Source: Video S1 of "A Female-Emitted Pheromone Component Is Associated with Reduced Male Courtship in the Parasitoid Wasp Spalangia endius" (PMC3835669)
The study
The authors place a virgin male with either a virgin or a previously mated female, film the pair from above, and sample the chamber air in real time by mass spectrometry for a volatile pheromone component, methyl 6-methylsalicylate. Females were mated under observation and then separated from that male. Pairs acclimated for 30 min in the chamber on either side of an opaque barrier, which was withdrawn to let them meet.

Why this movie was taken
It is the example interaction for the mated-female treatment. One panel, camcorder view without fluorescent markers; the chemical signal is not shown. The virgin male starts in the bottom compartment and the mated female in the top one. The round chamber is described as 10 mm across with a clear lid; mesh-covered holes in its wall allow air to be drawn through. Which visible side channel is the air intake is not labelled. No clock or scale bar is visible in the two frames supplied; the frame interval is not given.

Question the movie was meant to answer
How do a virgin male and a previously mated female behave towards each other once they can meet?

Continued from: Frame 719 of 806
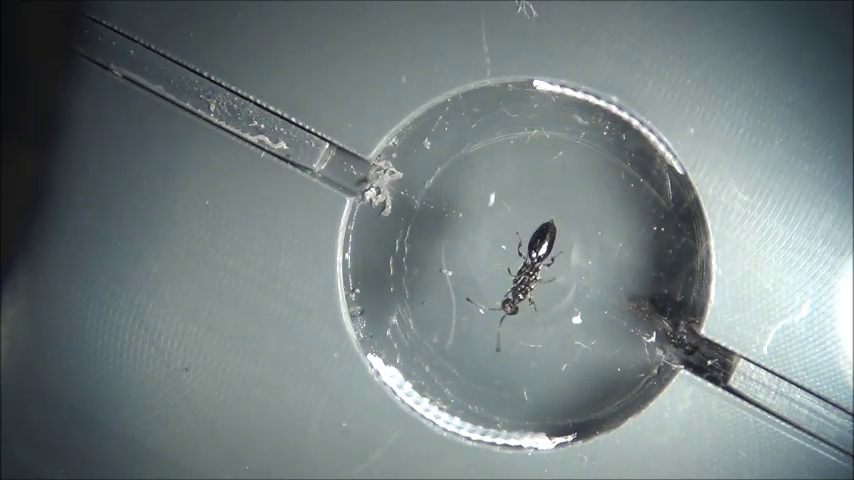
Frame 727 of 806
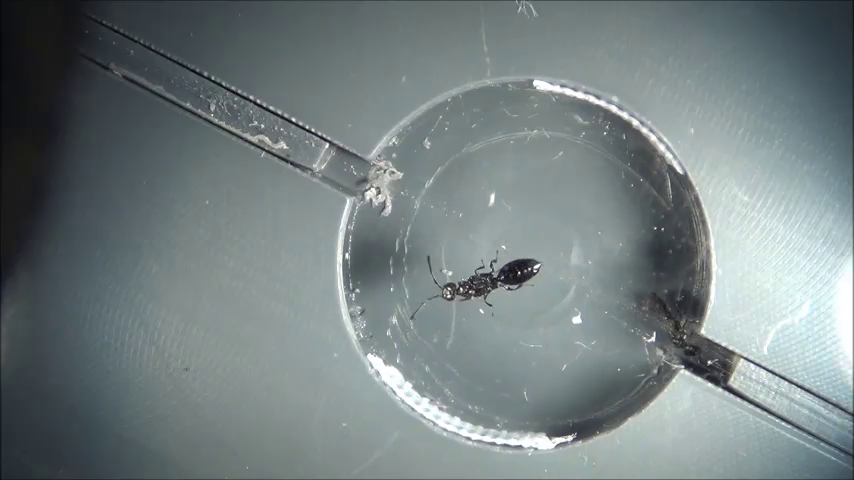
The mated female carries on the turn she began earlier, now facing almost directly away from the male's channel as she crosses the lid. Her head and thorax swing quickly round a nearly stationary abdomen, she almost halts while her antennae keep probing, and then she steps forward as her body keeps turning. The antennae end in a wide V, the one farther from the male bent back toward the opposite channel. This again looks like stop-and-sample searching, with antennal input probably setting when and how far she turns.

Two turns in a row away from him make alternating search turns a weaker explanation and avoidance somewhat stronger, but her moderate pace is still not flight, and odour, air movement or chance could also account for her heading.

The male keeps his head at the channel mouth while his dark, narrow hindbody starts to swing toward the chamber wall and his legs show beside it. He is turning about his head, probably for footing as he works into the opening, and not toward her. He shows no fanning or pursuit.

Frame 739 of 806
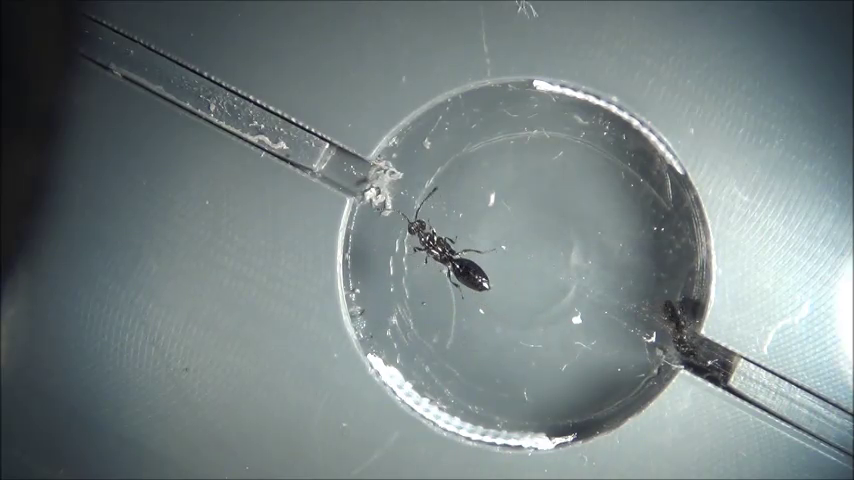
The mated female continues her turn in the same direction and heads for the channel opposite the male's. Her antennae shift first, while she advances only slightly. Her head and thorax then swing round over several steps, and after a brief slowing she strides forward, one hind leg stretched out behind. By the end one antenna reaches toward the mesh at that channel mouth. The antenna bent that way earlier may have sampled the side she has now chosen, and air moving through the mesh would be a plausible cue.

She keeps opening distance from the male, but her turn has swung past the line directly away from him. Avoidance alone therefore explains it less well than searching, or attraction to an edge, airflow or apparent exit.

The male goes on turning with his head in the channel mouth. His hindbody swings farther up along the wall, standing out as a dark wedge with the legs beside it, then shortens as he edges in. He is pushing farther into the opening and not backing out of it, and he neither fans nor follows.

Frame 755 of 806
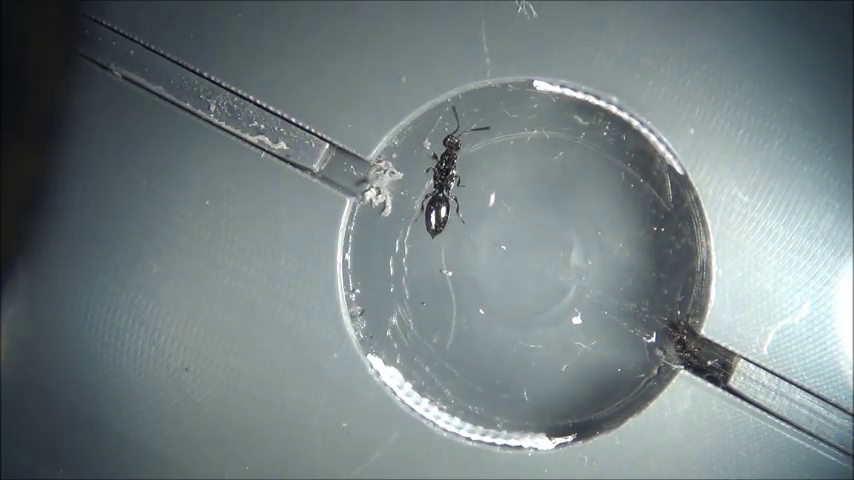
The mated female bypasses the channel she had been nearing, so she keeps searching rather than trying to leave there. Her near antenna moves off the mesh side to point ahead, she strides forward in two bursts with a slower stretch between, and her body swings round in the same direction as before until she heads for the rim beyond the channel. The antenna on the inside of the turn repeatedly bends outward before her head follows, as expected if antennal input guides her steering.

Passing so close without stopping weakens attraction to airflow or an exit, although she may have sampled the mesh and found nothing to hold her. Her sustained one-way curve now fits looping search better than avoidance of the male.

The male draws his hindbody in after him until it lies bunched at the channel mouth, with only a leg or antenna reaching out along the wall. He is active but absorbed in the opening, and shows no courtship as she moves about.

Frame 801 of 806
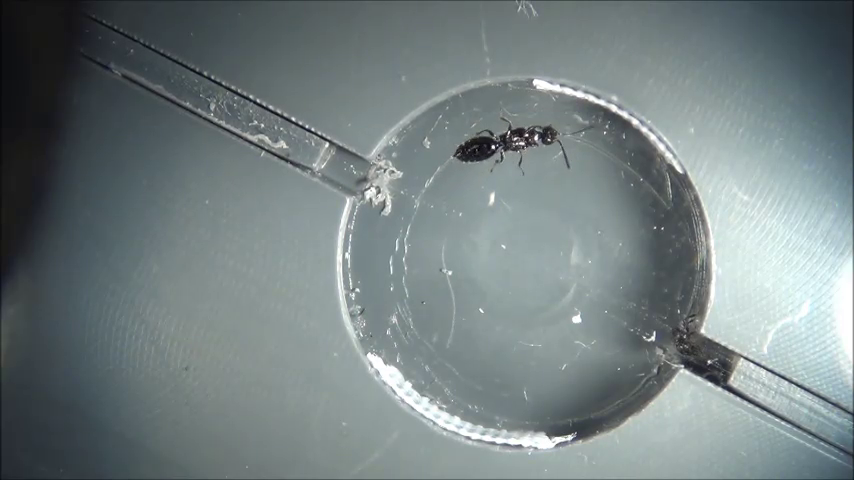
The mated female follows her looping search to the rim, samples it, then turns away along the wall. She walks forward while curving the same way as before, then stops as her antennae reach the edge. With her feet and abdomen nearly fixed, she brings the antennae together, then spreads them again. Only then do her head and thorax swing round, followed by her abdomen as she steps off. Touch at the antennae probably signals the wall and triggers the turn.

Her curve now points her back toward the male's half of the chamber, though not squarely at him, which further weakens sustained avoidance.

The male rests bunched at the channel mouth, then about midway moves again into a compact, rounded posture with thin dark parts, probably legs or antennae, braced against the wall. Which end of him now faces the chamber is unclear, but he neither fans nor follows.

So far the film shows courtship and a long mount without clear copulation, then lasting disengagement. That fits an unreceptive female, but whether she released a deterrent odour needs the chemical record.

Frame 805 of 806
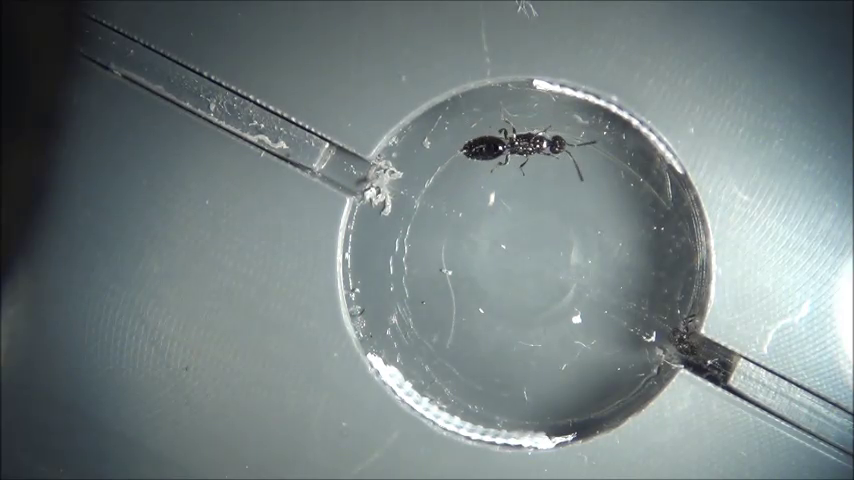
The mated female keeps turning away from the rim, in the same direction as her long loop, so she is still searching as the film ends. Her head and thorax swing inward while her abdomen edges forward, with several feet staying almost in place, so she probably pivots over planted legs before stepping. The antenna on the inside of the turn first draws back, then reaches forward again as her head comes round, which again fits touch or odour sampling guiding her steering.

Her heading now slants slightly more toward the male's side, but a small turn along a curving wall shows no attraction to him, and it gives avoidance no new support.

The male does not visibly change, staying bunched at his channel. His courtship does not resume before the film ends, but these last frames are too brief to separate chemical deterrence from her lack of receptivity.

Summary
A virgin *Spalangia endius* male finds, courts and mounts an already mated female, then leaves her without visible copulation. Times are frame numbers, since no clock or frame interval is given. He first scans with his antennae from a standstill (1–61), then turns and walks to her (by 141), probably guided by odour or sight. His antennal tips reach her head and side (169–175), and he at once starts to fan his wings (from 177), which may pull odour over his antennae or send her vibration. She pivots away without fleeing (183–241). He climbs on crosswise (by 287), aligns along her back, backs up to the tip of her abdomen (about 325–333), then creeps forward again (by about 361). He stays on her, partly slipped to her left side with an antenna across her head (about 460–515), until he dismounts (by 593). Touch and cuticular chemicals probably sustain this stage. He then turns his back on her (by 633), settles at a side channel (by 673) and later works his body into its mouth (from about 715). She explores the rim, and from about 703 probably the underside of the lid, with her antennae usually moving before her head and body. He never visibly resumes courtship.

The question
The movie answers it partly. A virgin male does approach, fan at and mount a mated female (141–287), probably tries to copulate (about 325–333), and stays mounted for a long time (to about 593). He then leaves, turns away (633) and does not court again, even when she walks nearer his channel (713). She pivots from his early advances and moves somewhat under him (183–241, 491), but shows no clear kick, flight or receptive posture. No copulation is visible; her abdomen tip is hidden when he is farthest back, so a very brief contact cannot be excluded. The behaviour fits an unreceptive female. Whether methyl 6-methylsalicylate ended his courtship cannot be seen, and one pair without its virgin-female comparison cannot show that her mated state was the cause.

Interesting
1. The male starts fanning just after his antennal tips reach the still female (169–177), keeps fanning when her pivot opens a gap (183–187), and folds his wings as he climbs on (269–283). Touch or very close odour may trigger fanning, with fuller contact switching him to mounting. I am sure of the order, less of whether he touched her. Test it with side-view high-speed video, offering odour alone or solvent-washed dead females.

2. The male backs up to the female's abdomen tip only briefly (about 325–333), then returns to her neck and stays for over 200 frames. He may retreat because she gives no receptive signal. I am sure of the movement, moderately sure it was a copulation attempt. Test it by filming virgin and mated females from the side and scoring whether the genital orifice opens before he backs up.

3. The male's courtship stays off after he dismounts (633–805), although she passes nearer than where he left her at 673 and he is active, working into the channel. This could be lasting inhibition, fatigue, or attraction to an opening while she walks on a different surface. I am sure he did not visibly court, but unsure why. Test it by offering him a fresh virgin female at set delays, with and without moving the air of the first encounter.

